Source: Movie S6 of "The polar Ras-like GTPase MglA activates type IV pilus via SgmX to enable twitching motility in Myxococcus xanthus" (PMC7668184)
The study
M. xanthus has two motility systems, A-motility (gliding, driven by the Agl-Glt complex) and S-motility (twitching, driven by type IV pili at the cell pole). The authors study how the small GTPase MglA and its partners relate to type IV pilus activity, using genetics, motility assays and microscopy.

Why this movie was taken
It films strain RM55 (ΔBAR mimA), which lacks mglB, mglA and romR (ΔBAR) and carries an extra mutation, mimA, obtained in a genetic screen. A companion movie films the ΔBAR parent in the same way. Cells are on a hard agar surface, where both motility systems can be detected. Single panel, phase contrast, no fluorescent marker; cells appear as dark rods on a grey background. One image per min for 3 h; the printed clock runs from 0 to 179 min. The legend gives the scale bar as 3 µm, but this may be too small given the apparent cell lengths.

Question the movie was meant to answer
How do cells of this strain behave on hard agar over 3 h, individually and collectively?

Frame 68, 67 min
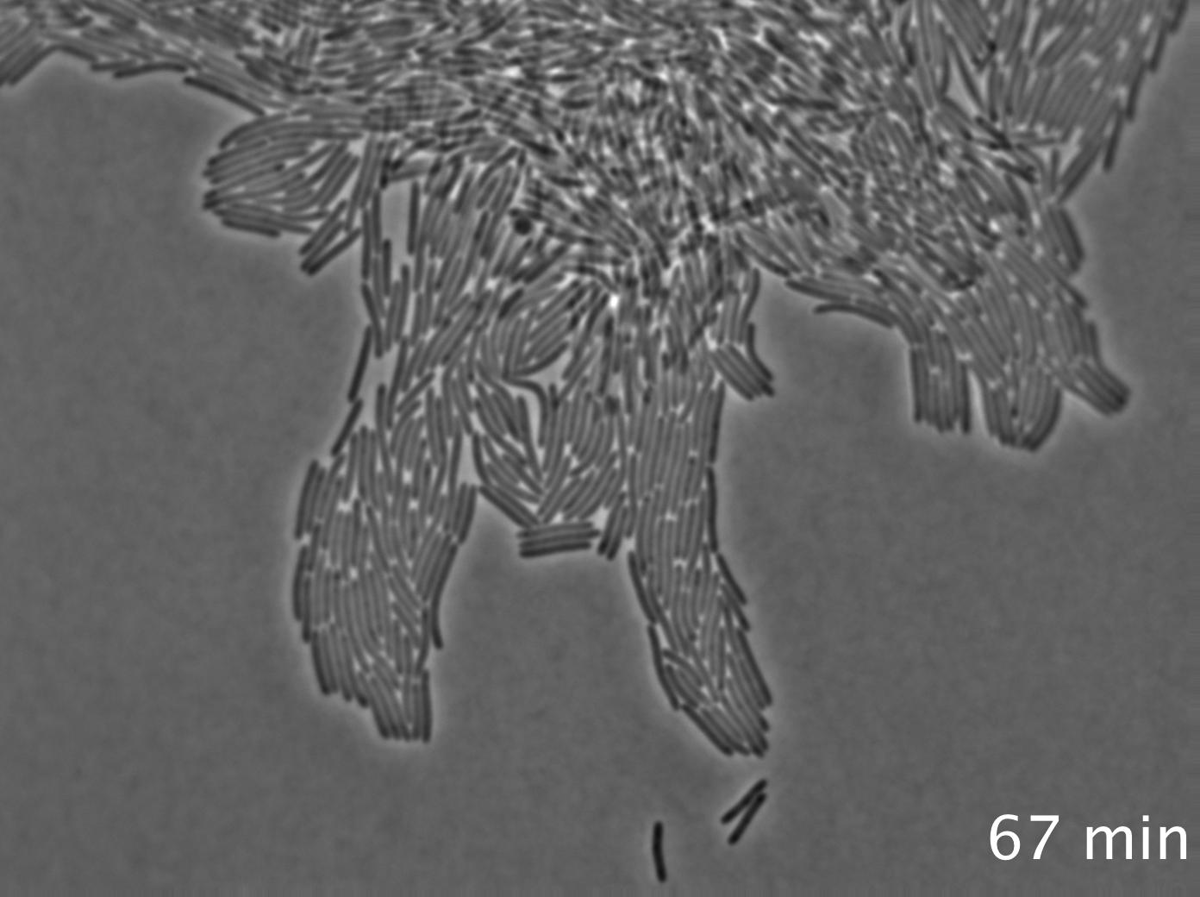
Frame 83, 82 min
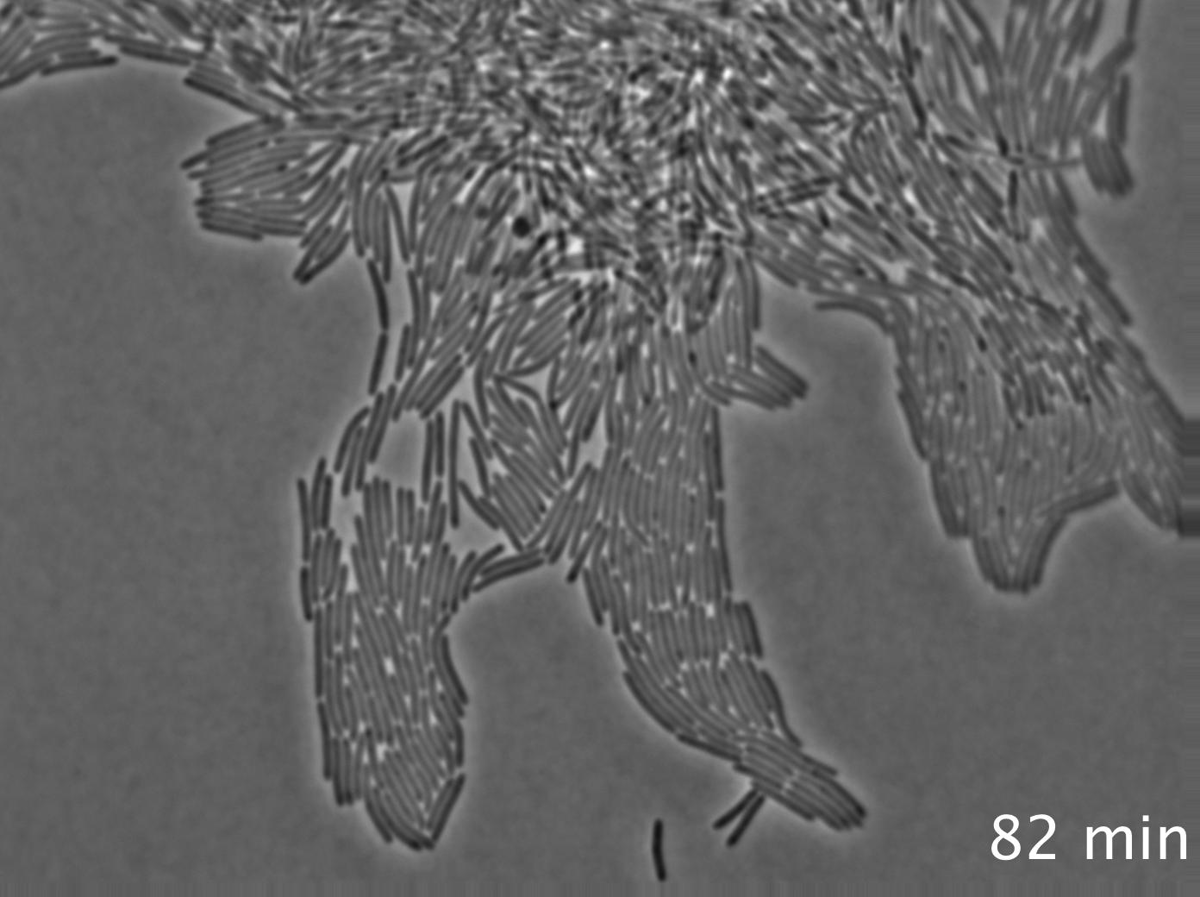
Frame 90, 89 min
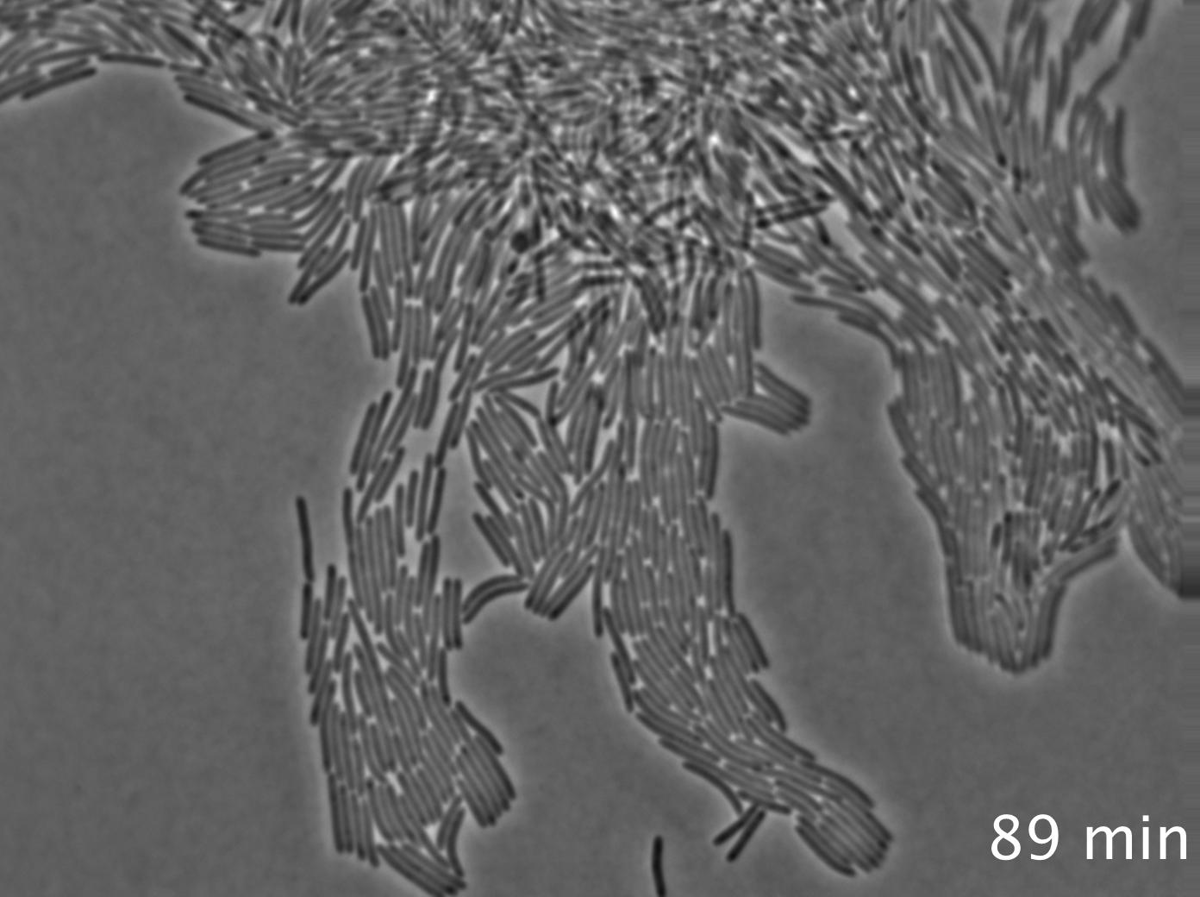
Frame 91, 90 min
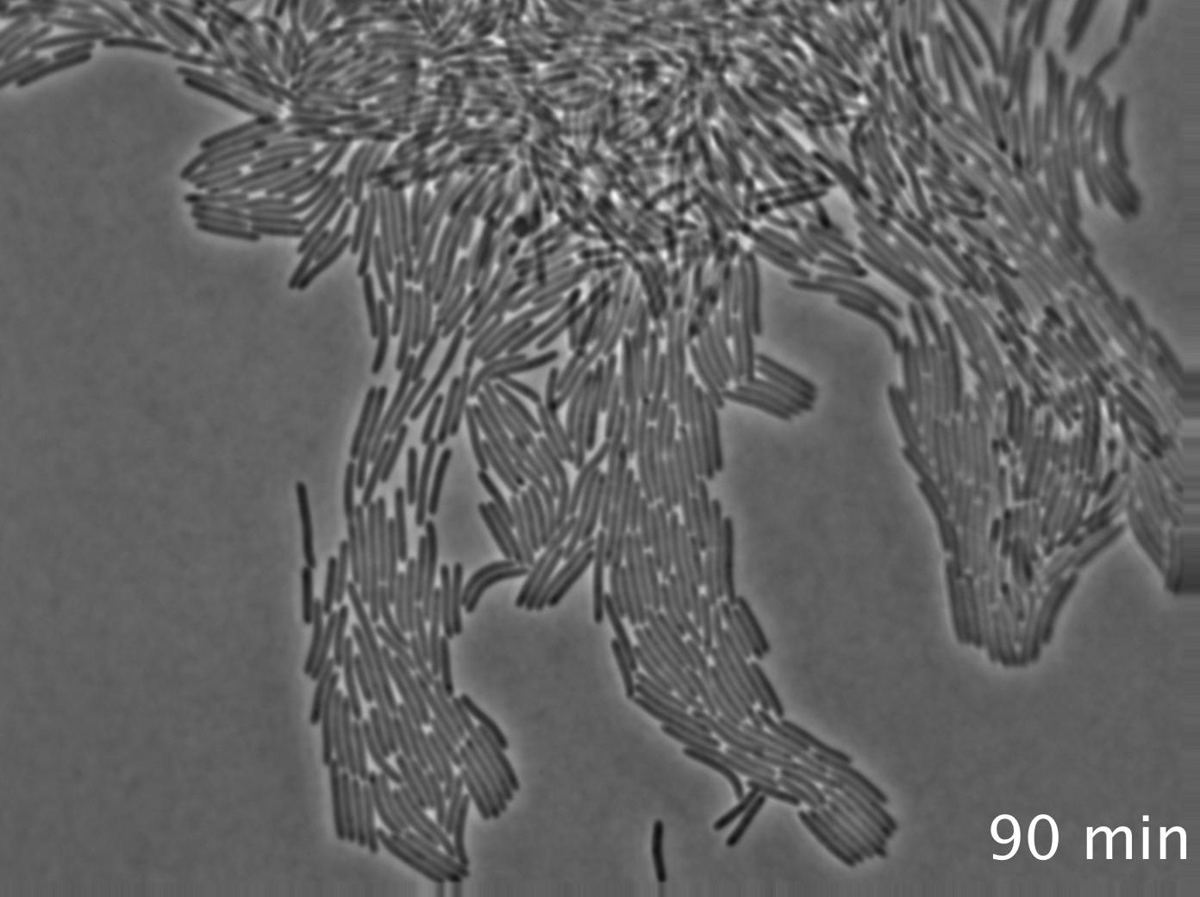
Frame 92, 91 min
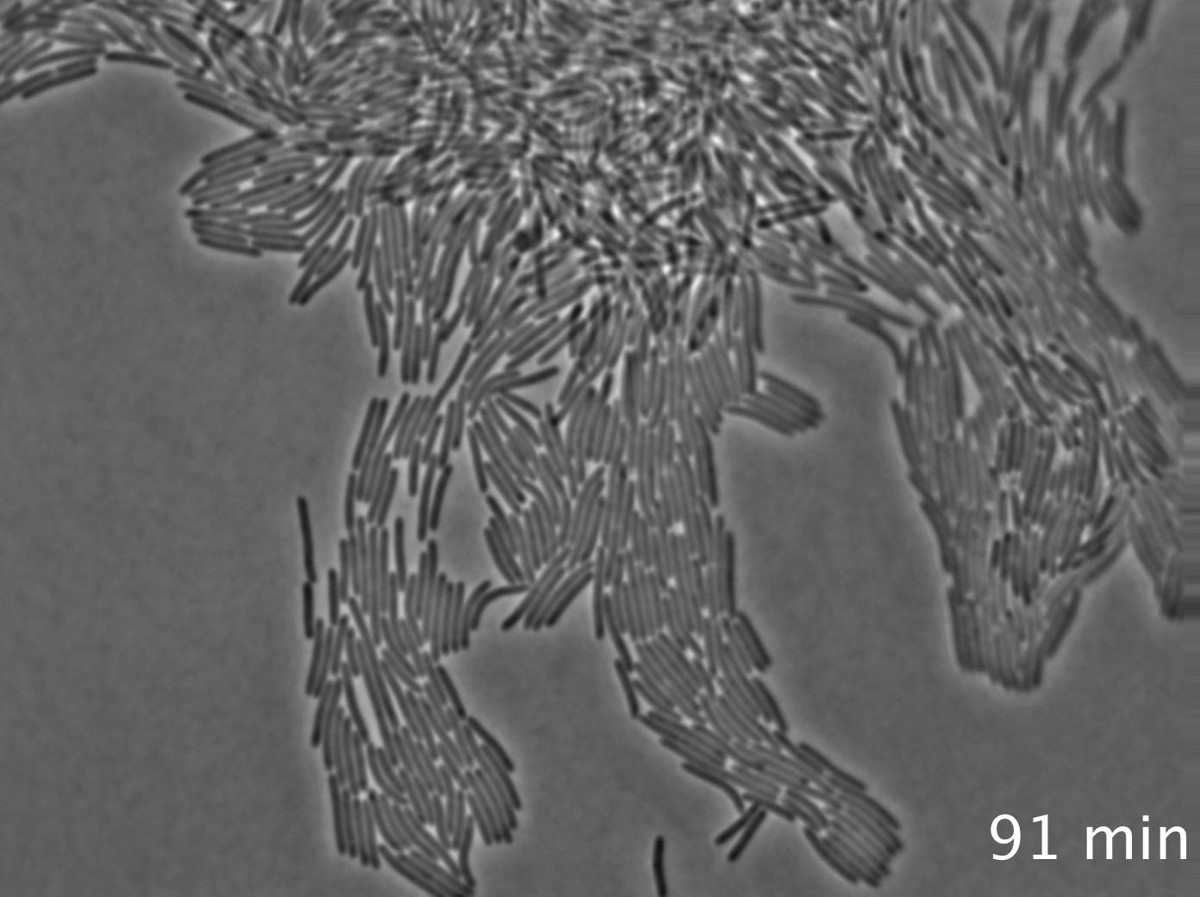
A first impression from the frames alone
Isolated cells stay inert through long contact, then leave one after the other once neighbours lie alongside. Seen: the tongue reached the pair at about 70 min and swept past without moving them. They held position for roughly 90 min more. One then slid off lengthwise from about 161-163 min and the other from about 168 min, after cells had aligned along them. Known: type IV pili bind exopolysaccharide (EPS) on neighbours, so S-motility needs close neighbours. Inference: contact alone may not be enough, and flank-to-flank alignment, accumulated EPS or a slow switch in pilus activity may be needed. Passive dragging is also possible. The long delay is not explained by the simple contact rule.

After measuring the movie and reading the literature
Jittering bacterial pair quiets on contact, shifts later
Of two bacteria lying together ahead of an advancing group, one jerked back and forth until the group touched it; both then stayed almost in place for about 90 minutes and finally slid under one body length beside newly arrived neighbours, while two other cells (2 of 2) kept side-by-side neighbours for 34 to 40 minutes without leaving.

Myxococcus xanthus lacking MglA regains pilus-dependent group movement through the mimA mutation. In this movie a tongue of cells advances past two bacteria, A and B, lying in a narrow V. The first reader called them inert through 90 minutes of contact, then released by flank alignment. Pili, EPS and pilus-less cells are not marked, so cause cannot be tested; what follows is one pair.

The sequence is real. The tongue touches the upper poles at frames 70-72, and both stay near their places for about 90 minutes. B slides at about frames 162-167 and A at 170-177. Three parts of the account change on measurement.

First, A was not inert before contact. In 18 of 68 one-minute steps it moved more than 3 px along its axis, at most about 13 px, a fifth of its length, with both poles together. The motion persists relative to B, so it is not stage drift. Two lone cells hardly moved. After contact 0 of 62 steps exceeded 3 px, and injected shifts show the tracker would have seen them. Contact coincided with quiet, but the pair in the ΔBAR parent movie, which touched no group, also went from 5/68 to 0/68. A time effect on the agar is therefore open, and pilus activity is only a possible cause of the jerks.

Second, the cells did not leave. B moved about half a cell length and A about 0.8, each stopping level with a block of parallel cells.

Third, the long delay is mostly time without lengthwise neighbours: contact was pole-to-flank until frames 152-156. From alignment, B waited roughly 6-10 minutes and A roughly 5-8.

Alignment still does not suffice. Of four cells that gained flank neighbours, A and B moved; the right-hand lone cell held for 34 minutes and the curved lone cell for 40.

The best explanation is ordinary neighbour-dependent twitching plus mechanical recruitment: cells lying across the stream stay pinned until neighbours moving along their axis carry or engage them. Active pulling and passive dragging cannot be separated, although A moved after B's block had stopped.

The paper reports that groups move in this strain and that the parent does not. Its stills at 0, 45 and 90 minutes miss the slides, and Fig. 2 has no single-cell tracking of this strain. Published work already states that S-motile cells on agar need groups and EPS, and that bipolar piliation gives reversals with little net travel. What remains is the timing and geometry of one pair, of low interest until more pairs are scored.

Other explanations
(1) Passive dragging or pushing only for the final slides, about 45%; overlaps with the best explanation. For: B moves with its block and stops with it. Against: A moved at frames 170-176 when B and its block had stopped; cells at A's upper end still moved. Not separable in phase contrast.
(2) Alignment as a sufficient trigger, about 10%. For: 2 of 4 cells. Against: 2 of 4 cells.
(3) EPS accumulation or slow pilus switch, about 10%. For: long wait. Against: A already jerked before contact (if pilus-driven); delay from alignment only about 5-10 min. Not testable without markers.
(4) Pili at both poles in tug-of-war, for the jerks, about 15-20%. For: Fig. 2D shows restored polar pilin clusters in ΔBAR mimA; mutants with bipolar pili reverse more often and show little net displacement (PMC7519303), though those strains keep MglA. Against: 2 of 2 lone cells do not jerk.
(5) Fluid film or loose attachment, with quietening as the agar dries, about 25% for the jerks. For: the ΔBAR pair goes from 5/68 to 0/68 with no contact. Against: A jerked until about 9 min before contact and then had 0/62; lone cells in the same field are still. Stage drift is excluded by A relative to B.

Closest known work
Nearest: PMC3016331 (opened): A-S+ cells on agar move in groups, isolated cells do not, and EPS is needed. Same rule; what is left as new is only the timing and geometry of one pair joining a group.
PMC4928896 (opened): S-motile cells move only in groups; expansion model with EPS deposition.
PMC7519303 (opened): strains with bipolar pili reverse more and have a mean squared displacement plateau. Resembles A's jerks; different strains, no contact timing in the passages read.
PMC4731782 (opened): pilus-driven single-cell motion in methylcellulose; cites aperiodic stick-slip in S-motility.
PMC13584747 (opened): about 10% of ΔpilU cells make short moves with minimal net displacement on 0.5% agar.
PMC4550276 (not opened, abstract opening only): hypothesis that cells align by mechanical interaction.

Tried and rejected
Stage drift as cause of the jerks: rejected (A relative to B, pole coupling). Tracker blindness after contact: rejected by injection test. Equal and opposite pulling between A and B: not found, r = +0.19, p = 0.12. Time-dependent quietening: not rejected; the ΔBAR pair shows it. Automatic tracking of B after frame 149 fails because neighbours cross the line, so final slides were read by eye. The curved lone cell is also the registration reference, so its stillness was checked in raw frames. The first pole tracker gave outliers and was replaced.

